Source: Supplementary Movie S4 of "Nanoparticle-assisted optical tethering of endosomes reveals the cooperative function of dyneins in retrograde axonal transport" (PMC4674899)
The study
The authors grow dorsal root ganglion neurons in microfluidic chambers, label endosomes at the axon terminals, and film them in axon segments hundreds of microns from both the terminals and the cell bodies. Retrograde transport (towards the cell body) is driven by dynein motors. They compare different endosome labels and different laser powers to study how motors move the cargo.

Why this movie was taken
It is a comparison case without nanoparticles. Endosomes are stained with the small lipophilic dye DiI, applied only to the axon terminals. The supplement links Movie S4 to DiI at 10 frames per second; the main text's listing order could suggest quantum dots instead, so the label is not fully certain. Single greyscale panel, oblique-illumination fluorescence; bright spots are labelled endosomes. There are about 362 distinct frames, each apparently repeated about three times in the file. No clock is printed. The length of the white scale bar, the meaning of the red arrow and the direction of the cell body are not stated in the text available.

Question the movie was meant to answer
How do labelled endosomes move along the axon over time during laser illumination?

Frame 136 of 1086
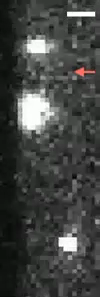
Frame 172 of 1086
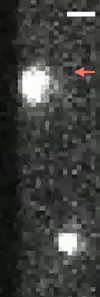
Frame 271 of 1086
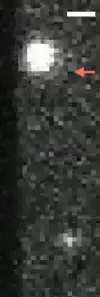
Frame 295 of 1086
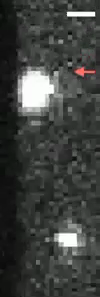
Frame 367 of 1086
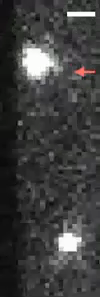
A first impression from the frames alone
Backward returns are faster than any forward run and fade out, like elastic recoil. Frames show: several returns begin with about one scale bar in two frames (clearest near 329-367, 413-421 and 807-820). This is roughly three times the fastest onward pace, and most returns then decay in shrinking steps over seconds. The ratio does not depend on the bar length or true frame rate. Known: a cargo in cytoplasm has negligible inertia, so a fast, decaying return needs a force that runs down, whereas steady kinesin stepping should give a more even pace. Inference: dyneins stretch a compliant link to the endosome, let go, and the link pulls it back. The slow tail suggests a viscoelastic link or cytoplasm. Kinesins relieved of opposing load remain an alternative for the slower returns only. The background does not mention elastic restraint.

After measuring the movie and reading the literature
Elastic snap-back of stalled endosomes, already reported
A cargo that stalls on its way along a nerve fibre snaps back, in most cases faster than it ever moved forward, and then settles; this looks like the elastic-tether recoil that the source paper is about, and part of this very trace is plotted in its supplement.

Missing tests first: no motor was inhibited, and this movie does not by itself show that return speed rises with stretch (rho 0.52, p = 0.10, n = 11). The recoil is seen; the elastic force is inferred.

One large endosome creeps up the frame, slows, and falls back 11 times. Nine of the 11 returns beat the fastest forward interval, seven of them by 1.8 times or more; two (469, 993) do not. The median is 14.8 µm/s, the forward maximum 7.9. The neighbouring spot stays within 0.14 µm per interval, so the field is not shifting. Nine returns fit a decaying curve better than an even pace, six strongly. Simulated even-paced returns produce that strong result in 3% or less of cases. Two are cut short and show no decay. The first reader's pattern is right, but the ratio is nearer two than three and returns last 0.2-1.3 s.

The background suggested tripled frames and DiI at 10 fps. The kept frames are all different. At 32 fps, the last five returns line up with the quantum-dot trace in Fig. S5a, and Movie S5 at 10 fps lines up with the DiI trace in S5b. The supplement's caption is off by one.

Three of four other movies opened show fast returns. The fourth, unperturbed transport, gave none in 41 moving tracks, with a detector that catches about half of known events. The strongest evidence is Movie S6 at 150 fps, where four of five returns reach 33-82 µm/s and then shrink step by step. S3 and S5 are sampled too slowly to exclude motors alone. Kinesin stays plausible for the slow tails found in three returns here, and for the two slowest returns.

None of this is new. The abstract states that an elastic tether stalls the endosome, which detaches with a recoil velocity proportional to dynein force. The paper argues from speeds beyond motors, neglects inertia, fits exponential recoil, and plots speed against jump size in Figs 3 and 4. Fig. S6 argues against endosome deformation. One mismatch remains: rates here (5-13 per s) are well below the paper's mean of 47 per s for INP100 endosomes; coarse sampling may explain this, untested.

The first reader rediscovered the paper's central claim because the background left it out. What is left is a slow tail that the authors plot (S5a, S6b, 5a) without, as far as I read, analysing it, and a corrected label for Movies S4 and S5.

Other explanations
1. Kinesin-driven return. For: tails at 0.4-0.8 µm/s in 3 returns; the two slowest returns (7-8 µm/s) fall near the ~6 µm/s kinesin reversals the paper says are hard to distinguish; Fig. 2e shows reversals. Against: 33-82 µm/s in 4 of 5 S6 returns. Untested by inhibition. ~5% for the fast phase, ~50% for tails.
2. Stretched endosome relaxing its own shape. For: the spot is large and saturated, so its width was not usable. Against: Fig. S6, <7% average width change, <4% of jump size, but in DiI endosomes. ~3%.
3. Drift, splice or compression. Against: steady neighbour; distinct frames; recurrence in 3 movies. <1%.
4. Tracking error from dimming or a crossing spot (near frames 80-145). Could affect the tail of the 91 return; the other ten start outside that window. ~1% for the whole effect.

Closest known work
PMC4674899 (source, opened): same phenomenon, explanation and, for five of 11 returns, the same plotted data. Left as new: nothing beyond a movie-label correction and a decay fit of this one trace.
PMC3069964 (opened, passages): melanosomes linked to microtubules by a spring in a viscoelastic medium, from motion across the track; no along-track recoil in the passages read.
PMC3431353 (opened, passages): tug-of-war model with elastic motor linkers, detachment and soft coupling (~0.01 pN/nm); no along-track recoil after stall in the passages read.
PMC7710357 (opened at search terms): nothing matching.
The source cites rare jumps in melanophores, QD-EGF and QD-NGF endosomes; those papers were not opened.

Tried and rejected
Frame tripling: rejected. DiI at 10 fps for this movie: rejected by the match to Fig. S5a. 'Faster than any forward run' for every return: fails in 2 of 11. 'Three times': measured 1.7-2.4. Speed rising with stretch: not significant here. The exp-plus-linear gain failed in 4 of 7 usable fits (the 293 fit is unusable). S5 tracker steps above 2 µm (e.g. frame 17) are detection errors and were ignored. S5 at 200 ms sampling gives 3.9-5.3 µm/s, limited by sampling, so it cannot exclude motors alone. S3 speeds (5-8.5 µm/s) assume 32 fps and a 1 µm bar and also do not exclude motors alone. Six literature searches found no closer independent report.

